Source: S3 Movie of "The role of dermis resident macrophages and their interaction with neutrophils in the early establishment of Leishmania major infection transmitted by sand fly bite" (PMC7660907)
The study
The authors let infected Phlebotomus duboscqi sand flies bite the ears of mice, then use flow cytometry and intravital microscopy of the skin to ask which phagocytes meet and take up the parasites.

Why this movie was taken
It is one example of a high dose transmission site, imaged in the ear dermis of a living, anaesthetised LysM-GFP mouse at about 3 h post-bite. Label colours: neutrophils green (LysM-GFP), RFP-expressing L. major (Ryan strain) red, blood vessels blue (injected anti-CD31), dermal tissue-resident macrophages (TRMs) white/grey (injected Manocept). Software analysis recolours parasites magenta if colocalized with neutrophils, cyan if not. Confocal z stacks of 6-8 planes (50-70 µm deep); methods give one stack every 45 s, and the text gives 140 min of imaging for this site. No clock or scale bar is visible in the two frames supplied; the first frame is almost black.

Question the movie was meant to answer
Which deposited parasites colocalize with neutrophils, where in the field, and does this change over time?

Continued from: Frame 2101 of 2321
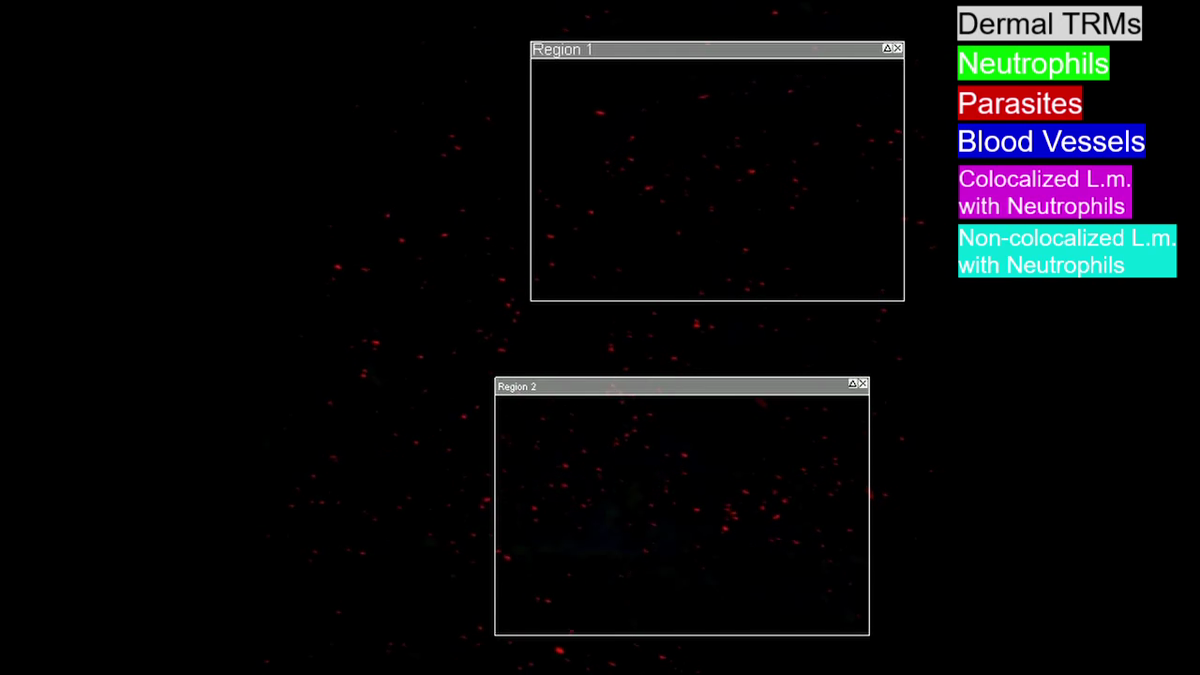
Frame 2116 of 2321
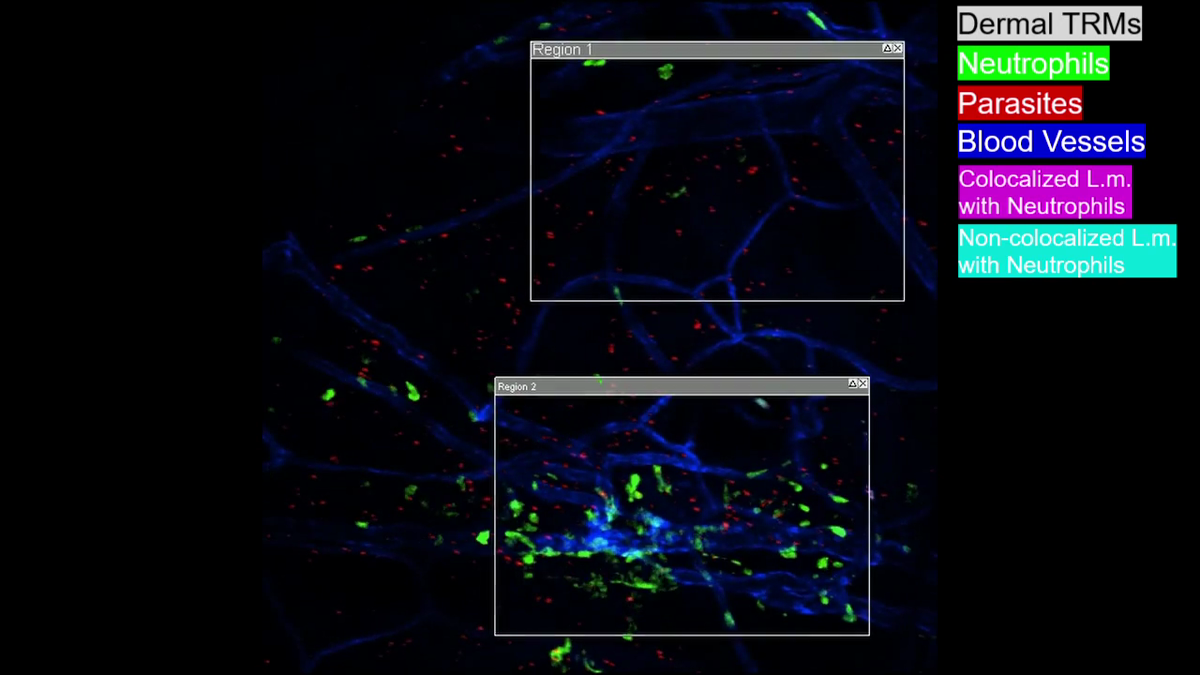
Neutrophils are crawling actively around a deposit that stays largely in place. Two GFP-positive cells lying close together among the parasites outside the core move apart steadily, in opposite directions, while recognisable *L. major* nearby hold position. That rules out tissue drift and fits self-driven searching; neither cell visibly carries off the parasite group. Beneath the core, a patchy neutrophil group draws out into a thinner file, perhaps guided by the vessel or adjacent matrix. The pale cell in the vascular loop stays put; it also shows dimly in the RFP-only view, so it may be autofluorescent tissue and not a Manocept-labelled macrophage.

GFP-positive cells again band along the CD31-rich core and are sparse in the gap and Region 1. The channels have faded back in on what looks like the early pattern, so this is probably a restart, not the swarm re-forming. The haze I noted last time is indeed vessel signal.

Neutrophils occupy the core where parasites were rearranging, and dim GFP signal adjoins the tighter parasite cluster. This supports jostling or carriage there, but overlap still can't show uptake.

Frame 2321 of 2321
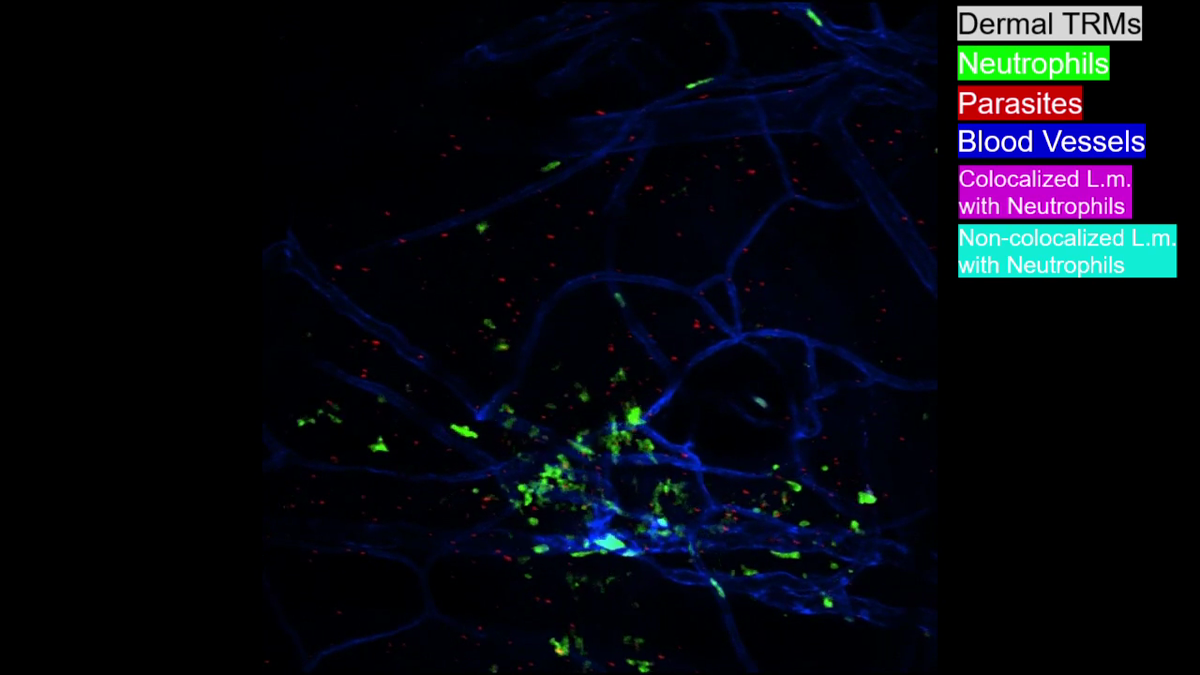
The neutrophils shift their swarm from the damaged vessel to the dermis beside it, in relays rather than as one outward wave. The clump on the core's flank swells and breaks up, and the file beneath the core thins. GFP-positive cells then pack the outer flank, and soon afterwards the capillary fork, which is still growing as stray cells reach the gap. Local attractant relays such as LTB4 could drive this, and fresh recruits may join. A bright group remains on the core vessel, so the bite is not abandoned at this stage.

RFP-positive *L. major* become hard to see within the invaded dermis, while distant ones hold their places as solitary neutrophils pass along the large vessel. In the RFP-only pass at the same stages, parasites persisted in that dermis and declined no more than elsewhere, so the swarm mostly hides them here. With the colocalization maps, this fits patchy capture inside the swarm without visible clearance.

The pale cell lying along the capillary above the fork never moves, so my "supply route" reading doesn't suit it; it may be a perivascular macrophage or an autofluorescent cell. The group below the core keeps its RFP overlap, a stable association that still doesn't prove uptake.

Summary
A sand fly bite spreads *L. major* widely through the dermis, but neutrophils concentrate around the damaged vessels. The movie replays one recording (reported as 140 min, starting about 3 h post-bite) with different channels, and dissolves between passes mix early and late states (near 297, 900, 1176). No clock is shown, so I give frames. The latest recorded state is at 606–611; the closing frame is only about halfway. RFP-positive parasites fill the dermis from the first pass and mostly hold position outside the swarm. Neutrophils clump on the core's flank by frame 36; the clump breaks up, new clusters build on the outer flank and then at the capillary fork, and cells scatter outward (to 285, again to 1165). In the latest stretch they thin around the core and fill the gap toward Region 1 (381–611). Attractant relays such as LTB4, known from other wounds (PMC7372224), could drive this. Solitary neutrophils crawl along distant vessels past parasites (361, 2321). Macrophages can't be judged: no Manocept mesh is visible, and the pale fixed cell seen throughout emits in several channels.

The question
Parasites colocalizing with neutrophils lie almost entirely in Region 2, about five in six in its core half. Region 1 parasites are nearly all non-colocalized, apart from brief events: one parasite beside the large vessel registers twice (1553–1561; 605 and 1669, the same moment in two passes), another once (1625), and one mark travels with a crawling neutrophil (721–737, 1781–1797).

The number does not build up. It fluctuates around fifteen to twenty from early to late, while positions follow the clusters and more than half of the marks last one sampled moment. The four at 1481 is a momentary dip that recurs at the same instant of other passes (1097, 1373). Non-colocalized parasites in Region 2's core half decline more than elsewhere over the first two-thirds of the recording (916–1165), but little afterwards. Counts are approximate, some marks hop between neighbouring parasites (1686), overlap doesn't prove uptake, and "non-colocalized" doesn't mean free.

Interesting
1. Neutrophil clusters form and dissolve in sequence at separate sites (326, 1481, 2321). This could mean a relay between local attractant sources. I am confident of the sequence, not the cause. Test: image mixed wild-type and LTB4-receptor-deficient neutrophils at bites.

2. The colocalized number stays level although the swarm moves into new parasites (1481–1671). Contacts may be mostly transient, or captured parasites may leave the plane or detection. Fairly sure of the level count; the cause is open. Test: photoconvert parasites at the swarm, follow them in deeper, faster stacks, then count infected neutrophils by flow cytometry.

3. Distant parasites hardly move, although promastigotes are flagellated: 26 of 27 followed in Region 1 keep their places, against about half in the core half of Region 2 (2001–2101). Matrix may trap the distant ones, or resident macrophages may already hold them. Quite sure they are stationary at this frame rate; rapid wriggling would be missed. Test: image flagellar motion quickly with the macrophage label displayed, and compare macrophage-depleted skin.

